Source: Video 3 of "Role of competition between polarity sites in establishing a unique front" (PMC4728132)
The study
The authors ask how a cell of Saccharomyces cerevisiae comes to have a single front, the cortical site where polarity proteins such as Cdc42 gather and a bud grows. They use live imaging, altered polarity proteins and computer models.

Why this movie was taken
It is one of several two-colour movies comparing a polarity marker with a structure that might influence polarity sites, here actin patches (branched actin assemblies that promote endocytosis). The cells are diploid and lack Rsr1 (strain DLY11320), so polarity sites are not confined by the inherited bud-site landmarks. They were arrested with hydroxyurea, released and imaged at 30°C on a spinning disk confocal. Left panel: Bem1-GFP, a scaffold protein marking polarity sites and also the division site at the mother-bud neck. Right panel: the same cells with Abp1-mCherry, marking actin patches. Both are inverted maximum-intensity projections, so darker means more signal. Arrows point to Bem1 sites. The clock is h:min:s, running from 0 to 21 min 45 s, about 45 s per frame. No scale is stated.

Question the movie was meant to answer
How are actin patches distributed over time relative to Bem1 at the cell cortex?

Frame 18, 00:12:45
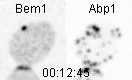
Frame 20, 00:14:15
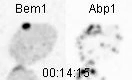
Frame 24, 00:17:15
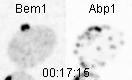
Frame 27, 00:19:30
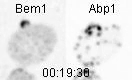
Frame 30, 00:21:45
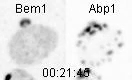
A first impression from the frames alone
Partner's polarity site disappears and then rebuilds at about the same place without Rsr1. An intense Bem1 cluster stands on the partner's flank at 15:45-17:15, fades at 18:00, is absent at 18:45-20:15, and returns faintly at 21:00 and strongly at 21:45 on the same flank. Rsr1 landmarks cannot direct this. If Bem1 really left, something else stored the position, such as residual Cdc42-GTP below detection, local actin, delivered membrane or septins. An Abp1 patch still marking the flank at 18:45 would fit such a memory. The flank lies near the edge of the field and shifts slightly, so movement out of view is the main rival reading.

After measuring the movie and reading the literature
Yeast polarity spot fades, then rebuilds nearby
In one neighbouring yeast cell, a bright polarity spot cut by the image edge fades below detection for about two minutes and returns close by, which fits the already known blinking of polarity sites in this mutant and does not by itself show a stored position.

The decisive test, seeing the whole partner cell, cannot be run: its cluster sits on the last image rows. In the part in view, one event in one cell, Bem1 is saturated from 15:45 to 17:15, faint at 18:00, at cell-body level from 18:45 to 20:15, and back at 21:00-21:45 with a visible centroid 1-2 pixels away. Whole-cell drift does not explain this, because the gap frames show as much or more of the flank than the frames with a cluster. Sliding along the cortex and back remains possible. Its remnant at 18:00 brightens toward the edge, but fully visible clusters moved 4 pixels in only 1 of 50 steps.

Fully viewed cells show that such behaviour is ordinary. In 5 of 5 with normal exchange, the winning cluster dropped to about a third or less and recovered, seven dips in all, to 3-4% in Videos 1 and 2 and to nothing twice in Video 4. All returned within 30 degrees of the old site, which is near but not always the same place: 4 of 7 came within 2 pixels, and neither complete blackout did, shifting 4-8 pixels. This speaks against a precise stored position. In Video 4 a second cluster even appears at the old neck as the first returns.

The loss and return are seen; the cause and the position holder are not tested. The source attributes oscillation to Cdc24 phosphorylation. Slow-exchange cells lacked a near-complete loss and return in five clusters, yet some fluctuated strongly, so they support this only weakly. The actin hint gets little support: Abp1 outlasts Bem1 to 18:45, then falls before Bem1 comes back, and normally lags it (Fig. 2D). Sec4 persists in one gap and septins in one, but better segmentation shrank the apparent benefit of septins. Residual active Cdc42, or chance re-nucleation nearby, also remain open for the single partner event.

None of this is new in kind. Okada et al. refer to 'in-place oscillations' of Cdc42 in rsr1-delta, citing Howell 2012, and the source says winners oscillate or disappear. I could not open Howell 2012. Figures 1, 2, 6, 10 and 12 do not show this partner or measure return distance. What is left is a rough distance measurement in few cells. Imaging whole cells with a septin or Sec4 marker and measuring return distance would decide whether anything holds the site.

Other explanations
Slides out of view and back: for, frame 25 brightens toward the edge, and Video 4 returns shifted by 4-8 px in 2 of 2 blackouts; against, steps of 4 px occur in 1 of 50. About 12%, main rival.

Drift of the whole cell out of field: against, as much or more flank in view in the gap. About 2%.

Focus loss: maximum projection, and partner body and upper cluster keep their brightness in frames 26-28. About 2%.

Independent re-nucleation near the old site by chance: if angles were random, within 30 degrees would happen about 1 time in 6 per event; the two Video 4 blackouts alone give about 0.03, from one cell. Not excluded for the single partner event; overlaps with the oscillation reading, about 15%.

Actin-patch memory: for, Abp1 strong at frame 26; against, it falls at 27-28 before Bem1 returns and it normally lags Bem1 (Fig. 2D). About 7%.

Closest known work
Nearest opened: PMC3730058 (Okada 2013, passages). It says negative feedback is implicated in 'rapid in-place oscillations of the Cdc42 cluster (Howell et al., 2012)' in rsr1-delta. Same: strain class, loss and in-place return. Different: its own data are septin caps displacing Cdc42 when exocytosis is compromised. Left as new: only a rough measure of return distance, mostly from Videos 1, 2 and 4.

PMC4728132 (source, passages): oscillation and disappearance stated, return position not measured.

Howell 2012: primary report, not opened.

PMC5536948 (opened in passages): cites oscillatory polarity accumulation; transient Cdc24 recruitment can leave a self-sustaining site in rsr1-delta.

PMC7328677 (review, passages): delayed negative feedback gives oscillating or wandering clusters.

PMC3577668 (passages): landmark-directed daughters; not this case.

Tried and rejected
Circle fits to the partner (radius 13-21 px) were unstable; replaced by registration. Abp1 above row 77 is overprinted by the clock. Tracker errors rejected: Video 1 frame 14 in a check is the panel title (16% printed there is wrong; 4% from a check is used); Video 2 frame 14 is the arrow. Video 4 arrow coordinates in a check ignored. My earlier statements that the upper cell's second dip returned in almost the same place, and that Video 4 gap 2 returned within 8-11 degrees, are withdrawn. Howell 2012 could not be read or found. Positive control: the threshold measure finds the visible blackouts of Video 4. Not runnable here: full-field partner, Cdc42-GTP reporter, actin loss during the gap.

